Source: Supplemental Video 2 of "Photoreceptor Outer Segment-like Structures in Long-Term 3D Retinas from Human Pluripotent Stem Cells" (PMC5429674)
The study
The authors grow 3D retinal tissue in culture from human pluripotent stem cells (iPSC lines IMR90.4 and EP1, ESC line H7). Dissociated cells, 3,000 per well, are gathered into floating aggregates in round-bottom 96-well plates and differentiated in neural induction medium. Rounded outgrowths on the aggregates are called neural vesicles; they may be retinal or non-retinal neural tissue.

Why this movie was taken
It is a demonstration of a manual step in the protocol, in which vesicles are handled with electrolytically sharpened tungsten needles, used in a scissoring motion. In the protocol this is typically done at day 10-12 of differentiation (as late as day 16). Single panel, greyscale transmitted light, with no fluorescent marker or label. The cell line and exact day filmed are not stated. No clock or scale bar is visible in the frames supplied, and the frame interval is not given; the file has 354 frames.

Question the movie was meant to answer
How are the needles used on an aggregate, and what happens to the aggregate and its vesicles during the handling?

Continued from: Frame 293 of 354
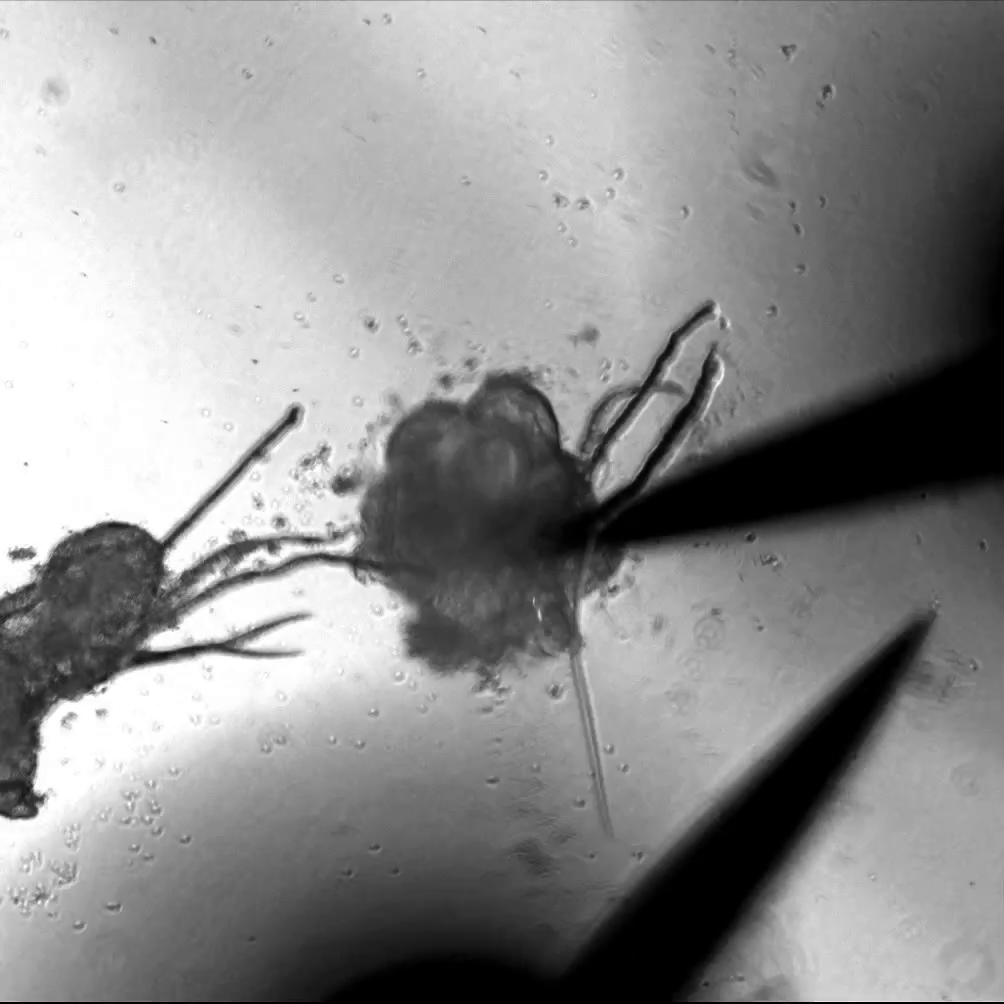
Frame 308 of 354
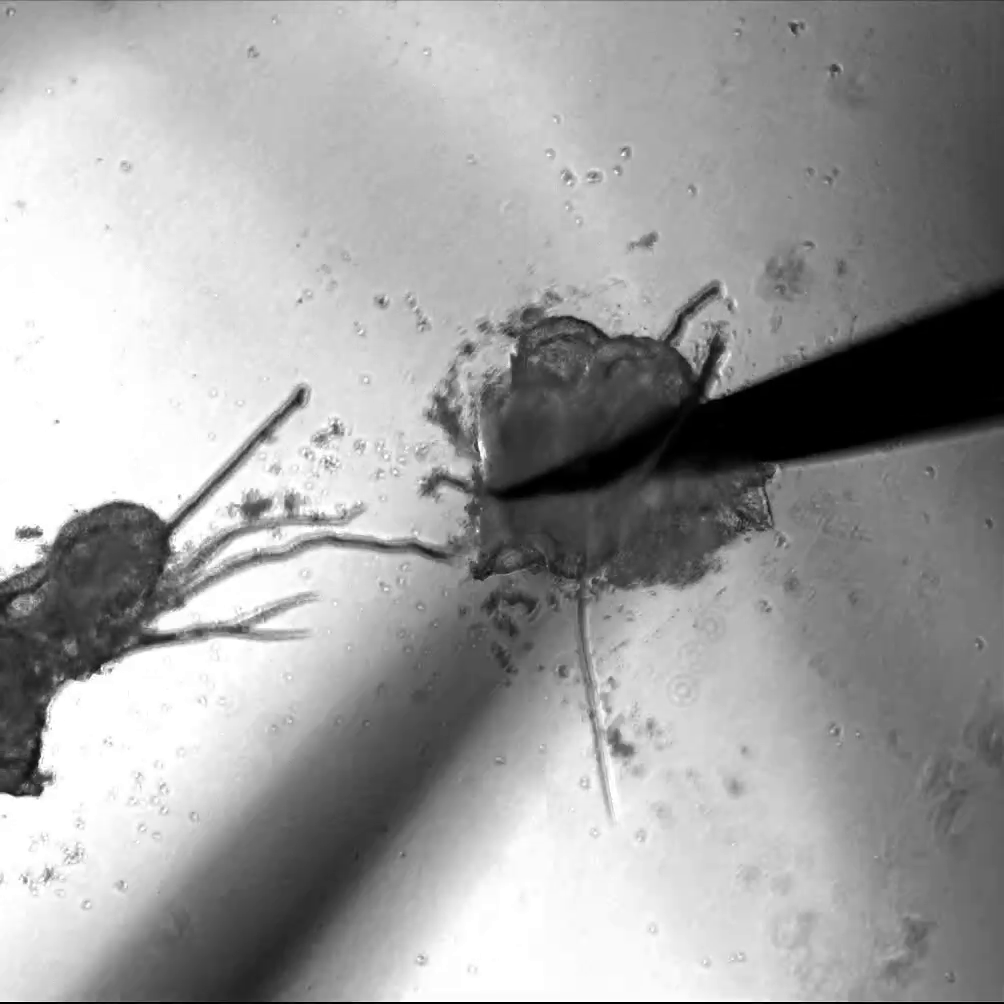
The lobed body slides and turns as one piece, now with no visible mechanical link to the dome-bearing piece. The first needle carries it away from the dome, then runs across its full width while the body shifts back toward the needle's shank. With the second needle withdrawn, nothing opposes this stroke, so it probably turns and drags the unanchored tissue rather than shearing it.

The upper lines in the gap keep their course relative to the dish as the body moves off, and one now ends short of it; they too are probably grooves, with clumps of debris attached. The line below the body also stays fixed and shows through the tissue.

The shaft now lies between rimmed vesicles, still smooth-walled, and the ragged lower tissue, which has spread sideways into a torn corner, probably sheared, loosened cells and matrix. Continuity beneath the metal is hidden. The second needle returns out of focus beside that ragged part, perhaps to supply the opposing force.

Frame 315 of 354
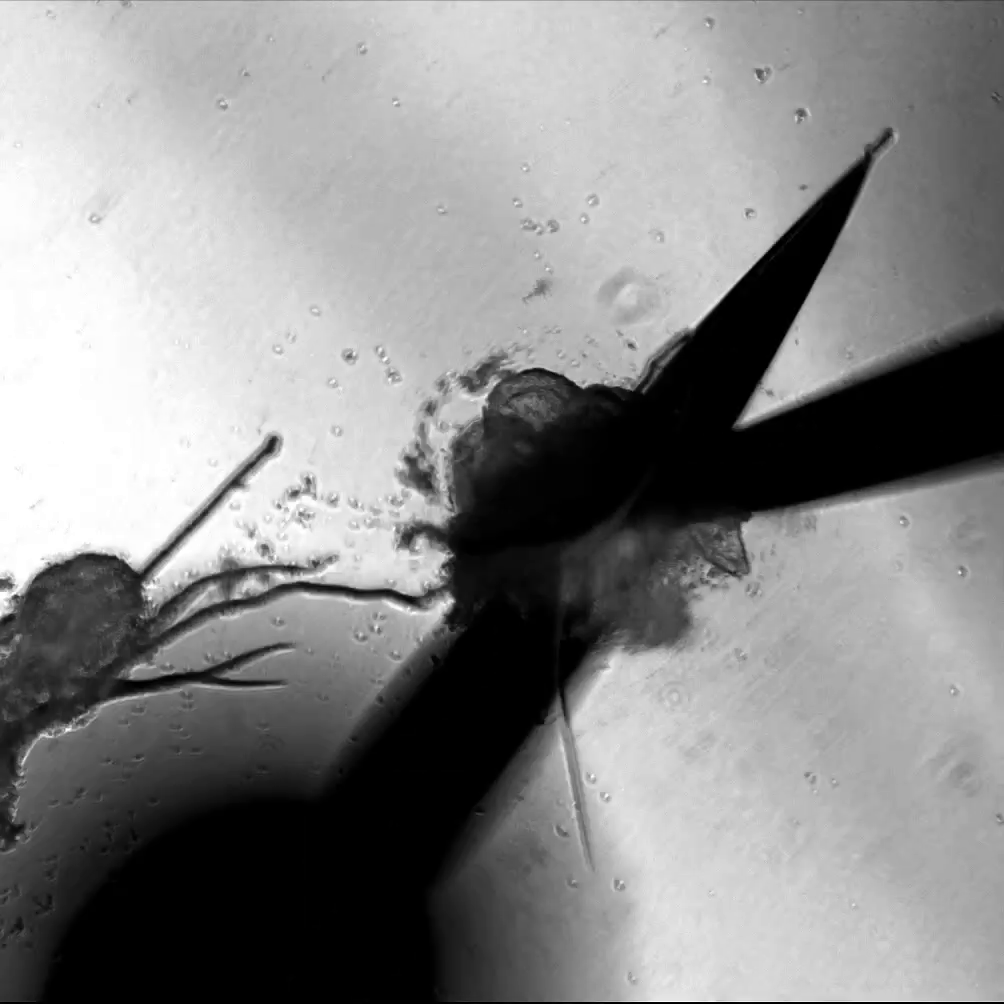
The lobed body is caught between crossed needles again, but it has not visibly yielded. The second needle first hovers over the gap between the pieces, swings to the body's far side and lowers into focus. It then sweeps quickly across the body and over the first needle, restoring the opposing force missing from the previous stroke. The rimmed vesicles now lie on one side of the crossing and the ragged torn corner on the other, so closing the blades would load the tissue between them.

The body, dome-bearing piece, first needle and floor grooves share almost the same shift, so the dish moved, and the tissue neither slid nor turned appreciably. Either the first needle is pinning it, or the second still lies above it. The visible lobes keep their contours, but the shafts hide any cut.

A short kinked mark just beyond the second needle's tip is probably a fresh score in the plastic, though adhering cells or matrix would look similar. The body's darkening is shadow, mostly from a broad dark disc that is probably the meniscus where the shaft enters the medium, not tissue damage.

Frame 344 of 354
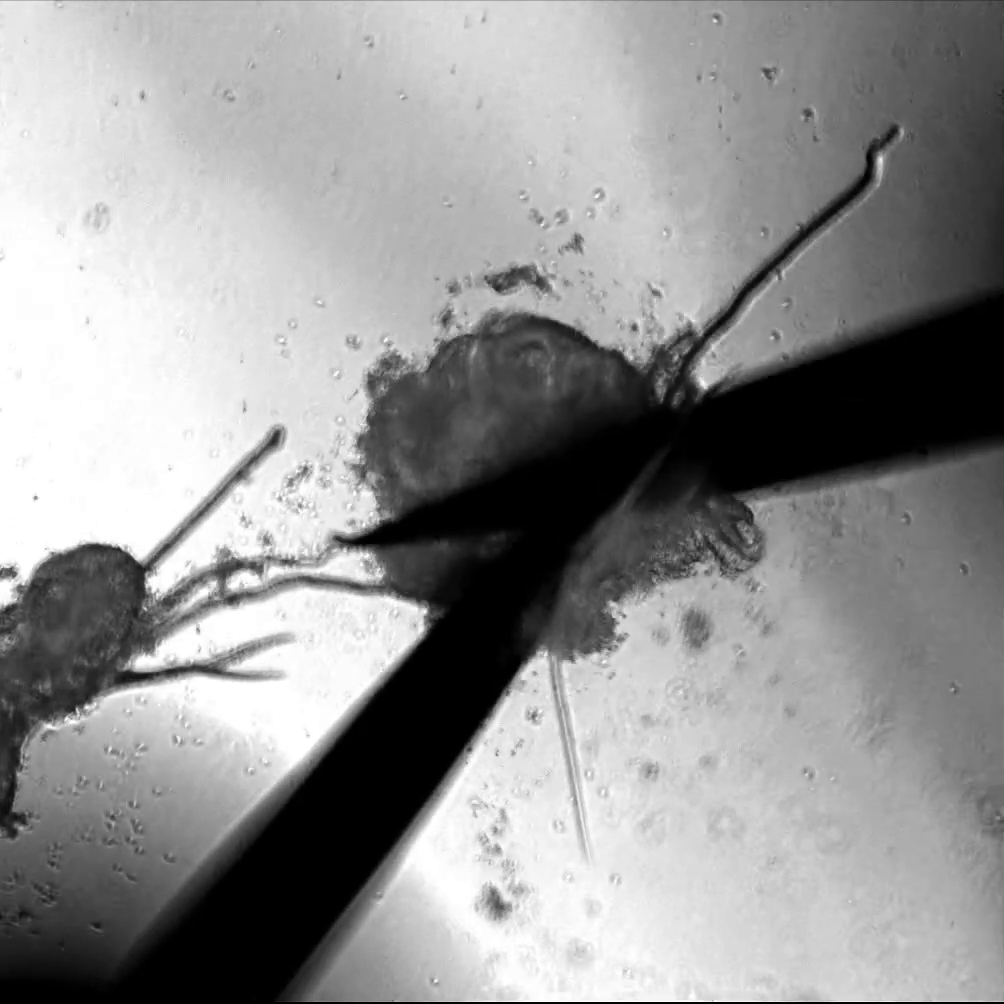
The lobed body is being cut again between its rimmed vesicles and its ragged lower tissue, and it has yielded mainly by shifting and spreading. The second needle draws back quickly along its axis, while the vesicle-bearing part moves outward and toward the dome-bearing piece and looks broader, probably from flattening or turning as well as reduced shadow. The first needle then lifts away, with the ragged end extended toward it. When it returns across the body, that end is shorter and folded, suggesting limp, torn tissue dragged by the metal.

The vesicle side stays smooth-rimmed, but the crossed shafts hide any complete cut. Clumps beside the torn edge are probably shed cells or matrix.

The retreating needle uncovers a dark line whose kinked end stays exactly where its tip had been, as expected of scored plastic. The lines in the gap also keep their course as the body advances over them, without buckling as compressed strands should.

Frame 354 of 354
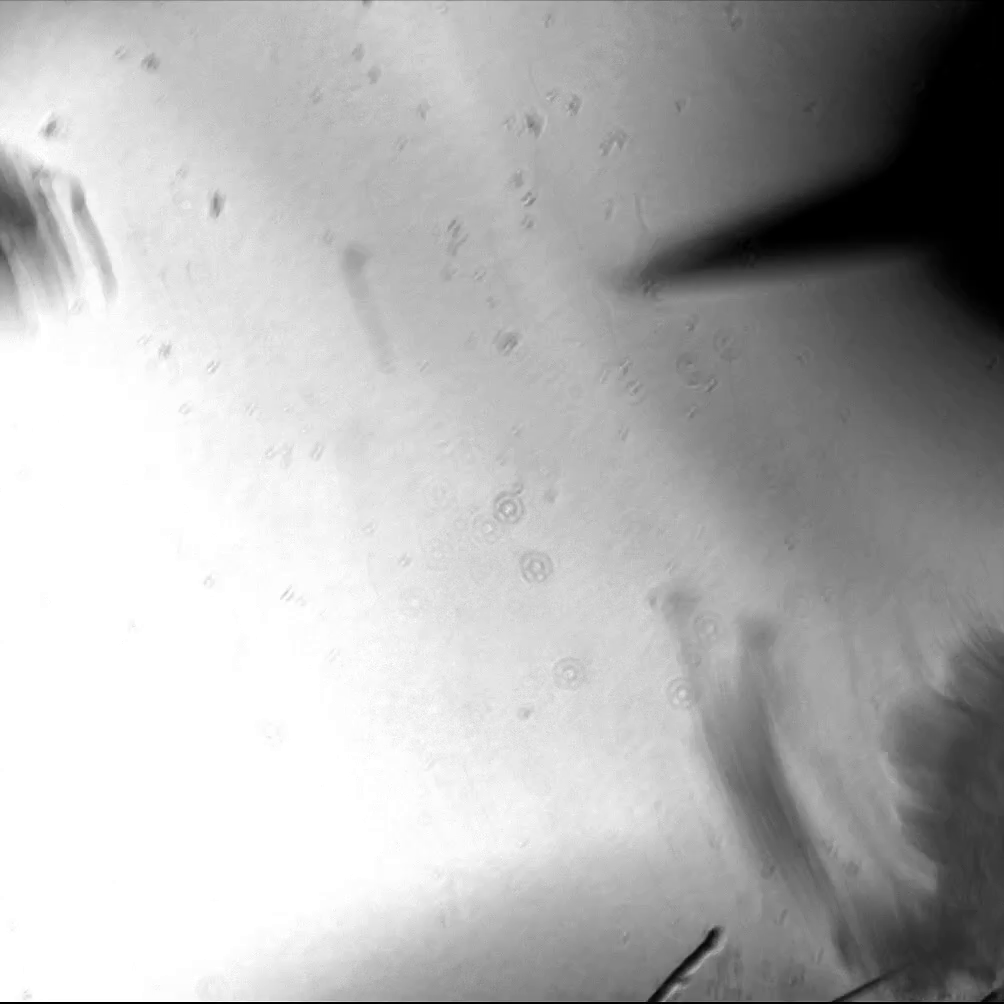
The last stroke draws the rimmed vesicles away from the ragged lower tissue, and the lobed body narrows to a waist where the blades cross. The first needle is pulled back across the second, leaving a new scored line where its tip had dragged through, and the vesicle side jumps outward as it goes. Once that needle leaves the body, two smooth-walled vesicles stand out beyond the second needle's tip. On the other side, a rimmed, finger-like flap extends from the torn end, probably neuroepithelium drawn out or opened by shear. Tissue beside the tip still looks continuous, so complete separation is not shown.

The dish then seems to be moved or swirled, or the recording is cut, and the known pieces leave view. Afterwards, streaked tissue passes out at one edge while a frayed piece enters at the opposite edge. Floor particles and a scored line hold position, so these pieces are moving independently of the dish, probably carried by stirred medium. That fits separate, unanchored fragments, but blur prevents matching them to the dome or vesicles. The movie shows mechanical separation, but not tissue identity, survival or healing.

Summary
The aggregate begins as one cohesive piece of neural tissue: a large dome and about seven or eight smaller lobes share one body (frame 1). In related cultures, such vesicles are neuroepithelium held together by cell junctions and matrix. Unanchored, the aggregate slid and turned under one needle, without lasting deformation (frames 47-69), and rolled again when that needle pressed over it (frames 82-86). Crossed needles supplied opposing force, and the shared tissue visibly gave (by frame 114). A vesicle and a small neighbour shifted outward, leaving ragged material at the cut (frames 147-151). The first needle then scissored along the second and pulled the lobed body off the dome and that pair (frames 159-179); the pair barely moved on the dish. Fine lines in the gap look like tissue links, but they keep fixed positions on the dish and are almost certainly grooves scored by the needle tips.

Further strokes drew the lobed body into a ragged tail and flap (frames 231-248), then a waist between rimmed vesicles and torn tissue (frames 344-350). Smooth margins persisted away from the cuts. Frames lack a stated interval, so rates are unknown.

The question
The movie answers this partly. The needles cross over the shared tissue, and one slides along the other, shearing what lies between; one needle may also pin the tissue, and both score the floor, so tissue is cut against the dish too (frames 114-179, repeated to 350). The handling clearly divides the aggregate into dome-bearing and lobed pieces. A forked line in the gap already ends free of the body at frame 179, and no mechanical link is visible by frame 308, although frayed matrix or cells may have bridged the upper side in between. Several vesicles keep rounded, rimmed walls, while cut edges fray and shed granular material. Shafts hide the instant of cutting, and complete separation of the later cut is not shown. Blurred final fragments cannot be matched to earlier pieces. Vesicle identity, survival and healing remain unknown.

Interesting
1. Damage looks local: rimmed vesicles persist beside ragged cuts (frames 179-350). Intact neuroepithelium may resist shear better than the shared core, though the core also received most strokes. Moderately sure of the pattern, unsure of the cause. Test with viability dye, ZO-1 and N-cadherin staining, and micro-indentation of both regions.

2. The torn tail stayed extended after the needle left (frames 243-248), whereas the flank recovered after lighter contact (frame 69). Strong shear may exceed the tissue's elastic range and rearrange or break junctions; adhesion to the floor could also hold the tail. Low to moderate confidence. Test with calibrated stretch-and-release on non-adhesive dishes, with or without blebbistatin.

3. Granular material gathers near cuts and scatters when brushed (frames 231-293), and soft strands from the first cut curve after the departing needle (frames 152-163). These may be dislodged cells in matrix or released DNA, or partly pre-existing debris or scraped plastic. Fairly sure that the material is loose and sticky, unsure of its composition. Test with nuclear, membrane-impermeant DNA and laminin stains, with and without DNase, against a needle-only control.

